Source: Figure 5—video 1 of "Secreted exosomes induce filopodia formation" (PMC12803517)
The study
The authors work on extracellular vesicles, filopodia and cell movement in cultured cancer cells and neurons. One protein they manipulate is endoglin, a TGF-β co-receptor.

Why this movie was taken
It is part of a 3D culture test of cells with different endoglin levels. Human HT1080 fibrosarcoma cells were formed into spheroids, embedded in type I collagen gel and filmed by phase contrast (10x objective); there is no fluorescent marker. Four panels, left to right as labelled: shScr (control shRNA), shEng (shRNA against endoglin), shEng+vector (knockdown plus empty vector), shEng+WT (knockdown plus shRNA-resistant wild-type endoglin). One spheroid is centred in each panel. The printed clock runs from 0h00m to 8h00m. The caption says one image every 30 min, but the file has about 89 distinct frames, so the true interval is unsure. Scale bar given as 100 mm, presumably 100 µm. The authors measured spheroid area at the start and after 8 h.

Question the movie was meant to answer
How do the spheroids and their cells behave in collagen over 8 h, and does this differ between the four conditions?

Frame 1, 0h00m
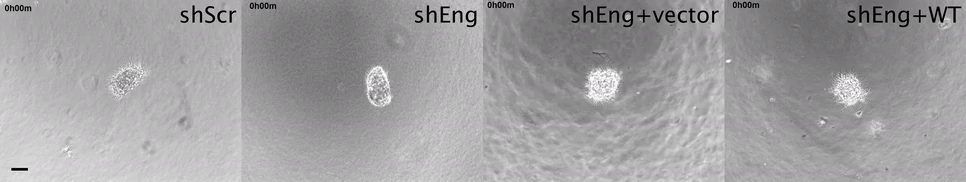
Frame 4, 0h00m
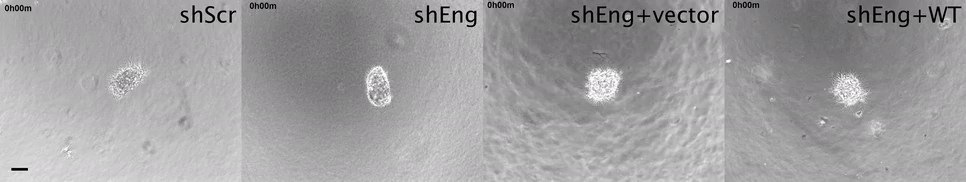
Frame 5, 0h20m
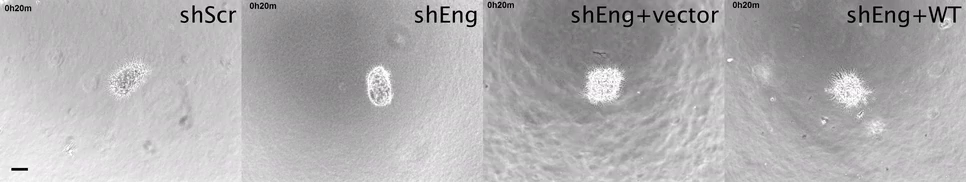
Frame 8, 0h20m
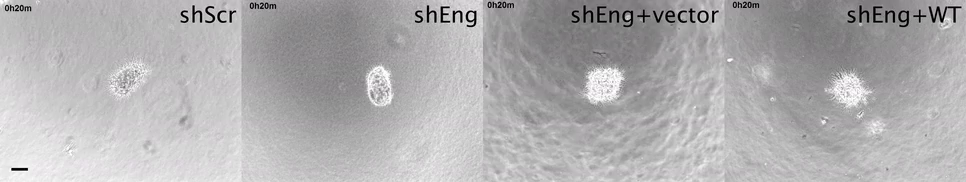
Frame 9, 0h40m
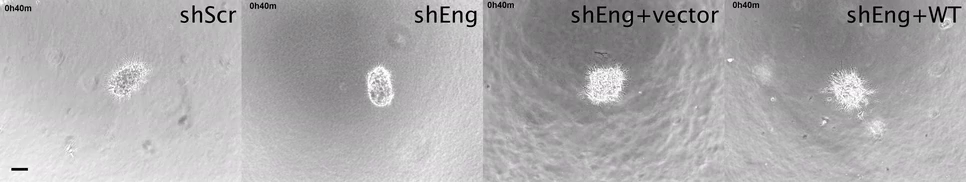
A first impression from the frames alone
Low-endoglin cells protrude but lag in moving bodies out and dispersing. Seen: the shEng rim is smooth at first and makes fine spikes by about 3h40m, but the first body with clear gel behind it appears only around 7h00m. The vector spheroid makes tapered strands by 2h40m, yet bodies stand free only around 5h40m. Control cells come free from about 4h00m and rescue cells earlier. Relative area growth at 8h00m is clearly larger in control and rescue. Inference: endoglin may matter more for anchoring protrusions, body translocation or rear release than for making protrusions. One centred spheroid per condition keeps this tentative.

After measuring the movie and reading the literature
Endoglin-poor tumour spheroids invade collagen late and less
In one movie with one tumour cell clump per condition, the two clumps with little endoglin spread less into collagen, as the authors already plot, but the movie cannot show that their cells protrude normally and fail only at moving their bodies out.

Cells leaving a tumour spheroid first push thin processes into the collagen, then bring the cell body forward, then let go behind. The first reader proposed that low-endoglin cells manage the first step and fail at the later ones. Nuclei, adhesions and rear release cannot be seen here, there is one spheroid per condition, and control and rescue already protrude at the first frame. The proposed delay from protrusion to exit therefore cannot be properly compared.

The basic difference is real. The movie holds 25 distinct images at 20 min clock spacing. Area rose about 2.4-fold in knockdown and 3.8-fold in knockdown plus vector, against 8-9-fold in control and 5-5.6-fold in rescue (vector rests on one threshold). Single cells come free at about 1h40 in rescue, 3h40-4h00 in control, 4h40-5h00 in vector and 6h40 in knockdown (by eye). The reader's order is right; two times were late, and knockdown spikes begin well before 3h40.

The claim that protrusion is spared is not supported. Over the first 4 h, spikes occupied about 6% and 11% of rim sectors in the two knockdown spheroids, against 34% and 37% in control and rescue (rough, since outlines and gel noise differ). The authors count fewer filopodia in the same knockdown line with two shRNAs, and in melanoma cells fewer new filopodia with unchanged lifetime. At equal growth of about 2.4-fold, the knockdown spheroid has two free cells, control and vector none, rescue about two to four.

Some measurements go the other way. Three knockdown strands moved at 36, 43 and 60 um/h at their fastest, against roughly 57-73 in one control and one rescue strand. One knockdown tip stalled from 1h40 to 4h20. The vector spheroid shows spikes early by eye but frees cells late. A later step may thus be impaired too; a selective defect is what the evidence does not show. Starting shape, compactness and gel texture also differ between panels.

The paper already plots the area result with rescue as a 3D migration defect. The adhesion idea is in print as well: endoglin supports filopodia, focal-adhesion signalling and migration in Ewing sarcoma (PMC9369355), and HT1080 cells blocked in exosome secretion make short-lived protrusions and move poorly (PMC4435734). What is left as new is only the time order of events in four spheroids.

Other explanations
1. Selective later-step defect with protrusion spared (first reader). For: vector spikes near 0h00-0h20 but free bodies only 4h40-5h00; shEng right tip stalled 1h40-4h20; stationary parallel spikes on the left shEng rim from about 2h00 to 5h20; thin rear fibre on one shEng cell; lower top strand speeds. Against: rim spikes reduced in 2 of 2 knockdown spheroids; matched-area exit not lower than control; tip-to-body lag similar in 4 of 4 strands; paper's filopodia counts. About 0.1 as selective; a later step being impaired as well as protrusion is more likely, and is allowed by the explanation above.
2. Spheroid compactness, shape, depth, gel or time since gelation. For: shEng starts smooth and compact, vector as a bright block, WT has satellite cells and a second clump; gel texture differs; a common true time zero is not shown. Against: the paper's multi-spheroid plot has the same order. About 0.25 as main cause of the timing details, about 0.05 for area.
3. Stronger cell-cell cohesion in knockdown: untested; Ewing cells lacking endoglin show unchanged cell-cell attachment. About 0.05.
4. Display artefact: repeats and brightness jumps are real but cannot make the shape differences.

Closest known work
NEAREST: PMC12803517 (source, opened): same spheroids, same area result and rescue. Left over: only the time order of spikes and free cells in four spheroids.
PMC9369355 (opened at passages): Ewing sarcoma; endoglin loss disrupts actin filaments and filopodia, lowers Boyden migration and alters spreading and focal-adhesion signalling. Same protein and adhesion idea; different cells, and no collagen spheroid time-lapse in the passages read.
PMC4435734 (opened at passages): HT1080 with Rab27a or Syt7 knockdown make more but shorter-lived protrusions, leave tumours less and migrate with poor persistence; Rab27a knockdown slows adhesion assembly, not disassembly. Nearest 'protrudes but moves poorly' case; not endoglin.
PMC4728450 (opened at passages): endoglin silencing lowers B16 migration and affects spheroids; no collagen dispersal in the passages read.
PMC4791242 (opened at passages): fibrosarcoma spheroids need integrin adhesion and contractility, and load the matrix before invading; no endoglin.
PMC4673294 (opened at passages): adhesion-poor colon spheroids stay static in collagen; different protein.
PMC4409298 (abstract only): endothelial endoglin knockdown alters zyxin and focal adhesions.

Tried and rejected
My first version said knockdown strands advance as fast as control. With one rule for all strands that no longer holds clearly, so the claim was narrowed. Segmentation with background from a fixed ring or hollow-core seeds failed (part of 22). Median radial reach was unreliable. Automatic free-body counts missed visible shEng cells and counted debris, so exit times are by eye. The shEng top tip trace is contaminated by a speck at 5h20, and 'vec left' and 'shScr left' lines missed their strands. The shScr bottom trace has drop-outs. Rim score outlines are imperfect. PMC5763795 gave no text to test.

